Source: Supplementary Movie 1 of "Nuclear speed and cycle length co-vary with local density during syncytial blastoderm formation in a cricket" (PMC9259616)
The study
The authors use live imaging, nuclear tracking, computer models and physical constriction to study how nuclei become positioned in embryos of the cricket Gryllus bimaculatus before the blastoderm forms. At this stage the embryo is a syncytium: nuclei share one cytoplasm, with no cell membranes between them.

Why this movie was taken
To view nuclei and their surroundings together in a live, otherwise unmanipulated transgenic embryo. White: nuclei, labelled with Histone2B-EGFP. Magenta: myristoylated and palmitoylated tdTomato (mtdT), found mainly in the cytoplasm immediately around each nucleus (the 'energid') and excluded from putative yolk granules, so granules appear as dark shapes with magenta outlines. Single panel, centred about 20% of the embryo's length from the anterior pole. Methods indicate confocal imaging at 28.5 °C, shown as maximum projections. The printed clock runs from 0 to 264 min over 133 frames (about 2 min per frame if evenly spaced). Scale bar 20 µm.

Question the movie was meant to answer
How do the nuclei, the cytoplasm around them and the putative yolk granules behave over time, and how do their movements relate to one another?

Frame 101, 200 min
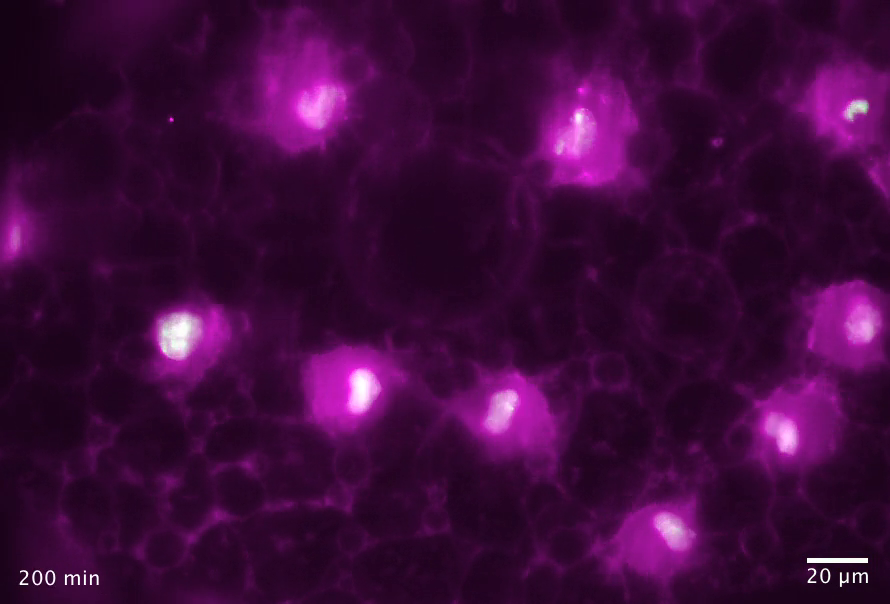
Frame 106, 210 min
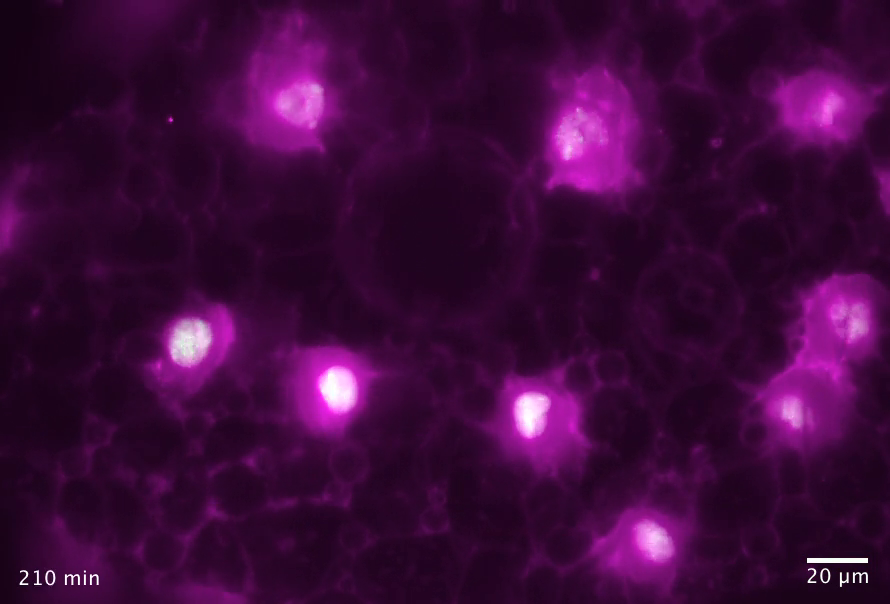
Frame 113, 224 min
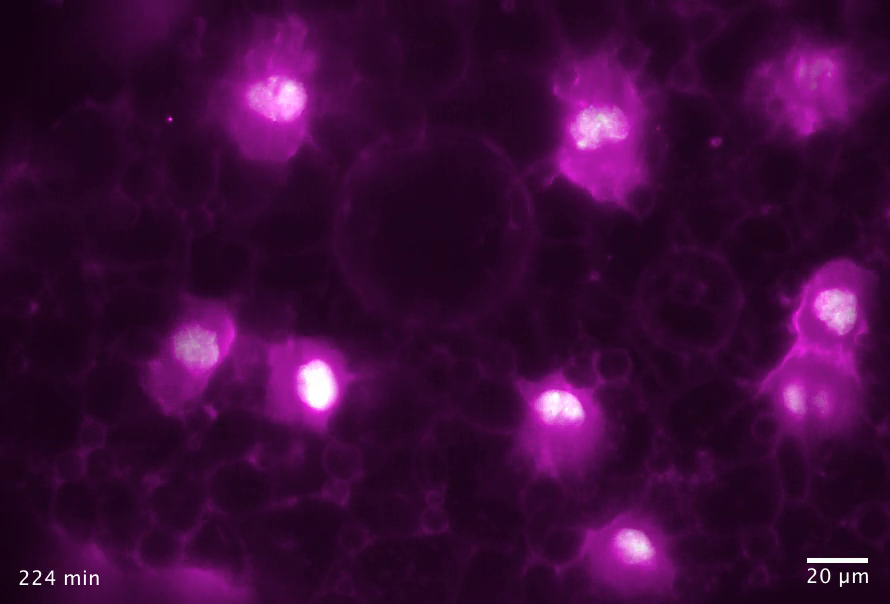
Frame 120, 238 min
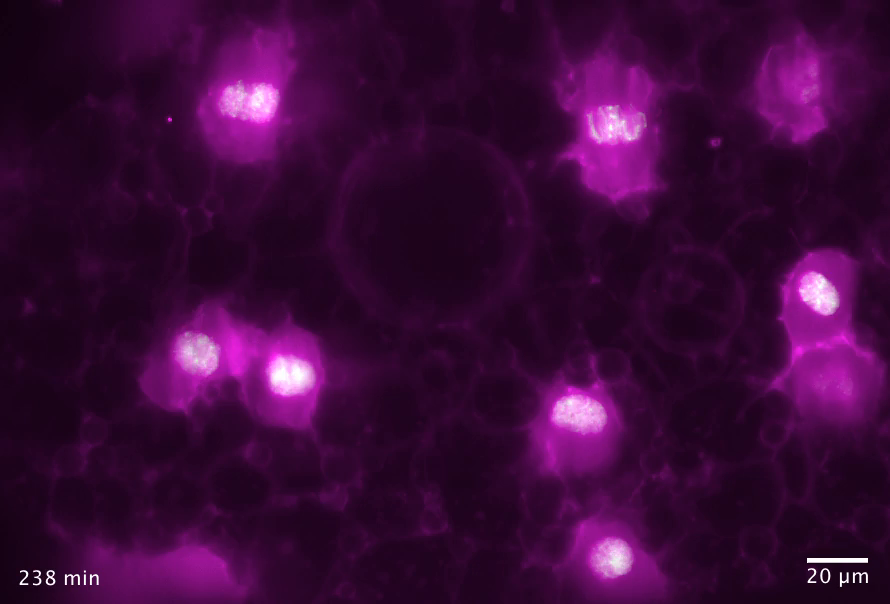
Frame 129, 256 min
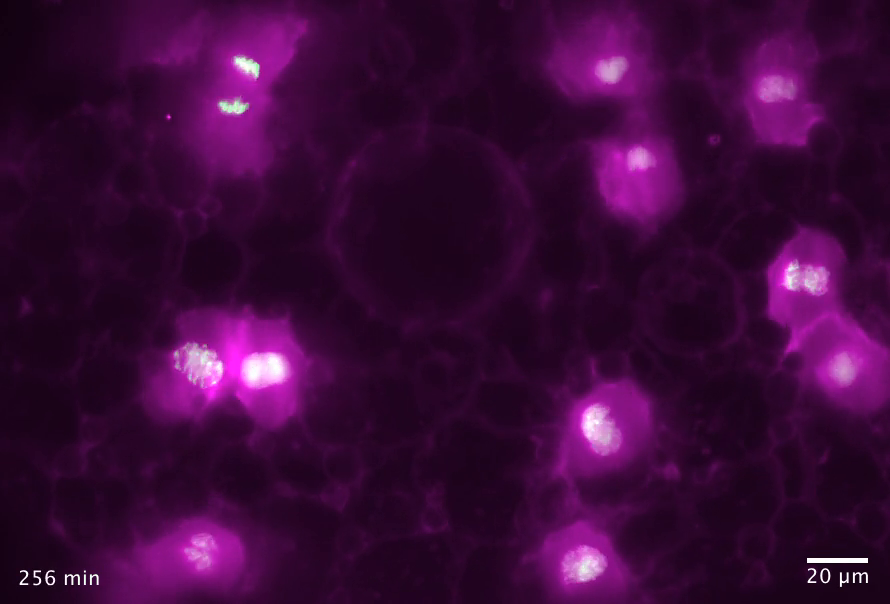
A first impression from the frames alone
Two non-sister energids converge although yolk without visible energids lies nearby. Seen: the middle pair's anterior daughter keeps leaving its sister and closes on a non-sister nucleus, from roughly 60 µm apart at 200 min to about 20 µm by 256. Around 226-238 min the inner anterior energid extends mtdT toward it, ahead of its own nucleus. Yolk toward the lower anterior side shows no energid in this plane for much of that time. Established: mutual repulsion, or moving toward the largest free space, is a common explanation for spacing of syncytial nuclei, and neither simply predicts this approach. Inference: pulling may persist in the direction set by the last division until blocked, or overlapping asters or shared cytoplasm may draw the two together.

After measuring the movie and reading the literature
Nucleus leaving its sister meets an unrelated nucleus
In a cricket embryo whose nuclei share one cytoplasm, a new nucleus keeps moving straight away from its sister until it appears to meet an unrelated nucleus; because all eight tracked daughter nuclei move away from their sisters in this way, the meeting looks more like chance than attraction.

What could not be tested comes first: the movie is a maximum projection about 42 µm deep, so depth, microtubules and forces are unknown. There is one such close approach, in one movie.

In early cricket embryos nuclei spread through yolk, each with its own island of cytoplasm, the energid. The first reader saw a new nucleus (M) leave its sister and close on an unrelated nucleus (In). In the projection this is real: 62.7 µm apart at 200 min, 21.1 at 256 and 19.7 at 264. M covers about 33 µm and In about 9, while nearby yolk shifts by only about 3 µm. The membrane marker extends from In's side first, then forms a bright patch between them without chromatin. The yolk described as empty is being entered by another energid, seen diffusely from about 200 min and as a nucleus by 256 min.

Does In attract M? The other nuclei in the field say probably not. In 4 of 4 tracked divisions both daughters move away from each other, 8 of 8 nuclei, and 43 of 45 twelve-minute windows stay close to the division axis. Several hold this course while heading past or away from their nearest tracked neighbour. M's own track cannot tell the two ideas apart because In lies on its axis. I therefore favour the reader's first suggestion, persistence along the division axis until blocked, at about 75%.

Some measurements point the other way. M speeds up at about the time the marker bridge forms, but two distant nuclei with no contact speed up similarly, so this is not good evidence for pulling. In turns off its axis when close to M, which leaves room for a local interaction. A second pair of unrelated nuclei also converges and touches, but keeps a bright seam and stays about 32 µm apart. Contact therefore does not always draw nuclei closer.

The source paper makes this less surprising than the reader thought. It argues against mutual repulsion, proposes pulling away from the sister, and reports that nuclei stop seeking open space later in the cycle and near the surface. Its model has no pull in that later phase, so straight movement lasting an hour is not directly explained. I opened all six figures; none shows this encounter. Drosophila explant asters repel over tens of micrometres, a different system.

Overall: a confirmed projected approach, most likely ordinary straight-line spreading, with an untested hint that meeting energids may either merge or hold.

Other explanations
1. Attraction through a shared cytoplasmic or aster bridge (about 10%). For: mtdT builds up between the pair; In's heading changes near M. Against: 62.7 to 40.9 µm of the closure precedes a clear bridge; the speed recovery also occurs in 2 of 2 distant nuclei checked; the other contacting pair (P1–R) keeps a bright seam from about frame 107 to 133 and holds at about 32 µm (32.4 at frame 113 and about 32 at frame 129 from a check centroids).
2. The nuclei are at different depths and only appear to converge (about 10%, not excluded). The projection is about 42 µm deep, so 20 µm in 2D could be about 45 µm in 3D. Against: mtdT between them exceeds the outer sides of both energids, which overlapping two bodies in a maximum projection would not by itself give; out-of-focus light or a hidden third energid without visible chromatin could.
3. General anteriorward spreading (about 5% alone). M, U1, P2 and R move anteriorly; MS, U2, P1 and In move posteriorly.
4. Movement to free space: a crude 2D Voronoi score for M is positive at 188-196 min (0.66, 0.9) and negative at 204-252 min (-0.10 to -0.86). It disagrees later but is cropped and 2D, so weak evidence.
5. Yolk flow: excluded at this scale.

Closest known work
Nearest: PMC9259616 (opened; source). Same: daughters pulled away from each other, and no space-seeking in Phase B or near the surface. Left as new: one described encounter with mtdT between the energids, and headings held along the division axis for over an hour in this movie.
PMC10911390 (opened by keyword; Drosophila explants). Same: asters meeting in shared cytoplasm. Differs: asters repel up to about 30-35 µm, with repulsion lost or weakly attractive below 3 µm; ablation between them makes them approach. Distances here are between nuclei and in 2D.
PMC8641897 (opened by keyword). Same: an attractive force between nuclei is inferred. Differs: Drosophila cycles 11-14, whole-array fit.
PMC5374399 (opened by keyword). Same: non-sister nuclei coming together in a syncytium. Differs: mitotic chromosome collision and fusion in a Drosophila mutant, none in wild type; no fusion seen here.

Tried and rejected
The idea that bridge formation speeds M up was tested against U1 and U2, which show a similar recovery without contact: rejected as specific evidence. Drift, repeated frames and granule flow checked. Voronoi score kept only as weak evidence. Dimming of In (green maximum 255 to 140 to 255) could be depth or chromatin compaction, so not used. Scripts failed at checks and, after two tracks, 37; a check completed them. Tracks U1, U2, InS and P1 end before the movie does (automatic tracking; edges, divisions or dimming), so window counts differ between nuclei (3 to 9). Windows within a nucleus are not independent: N is 4 divisions. Red saturates between the pair after about frame 125. Searches found no report of this encounter, in open papers only.

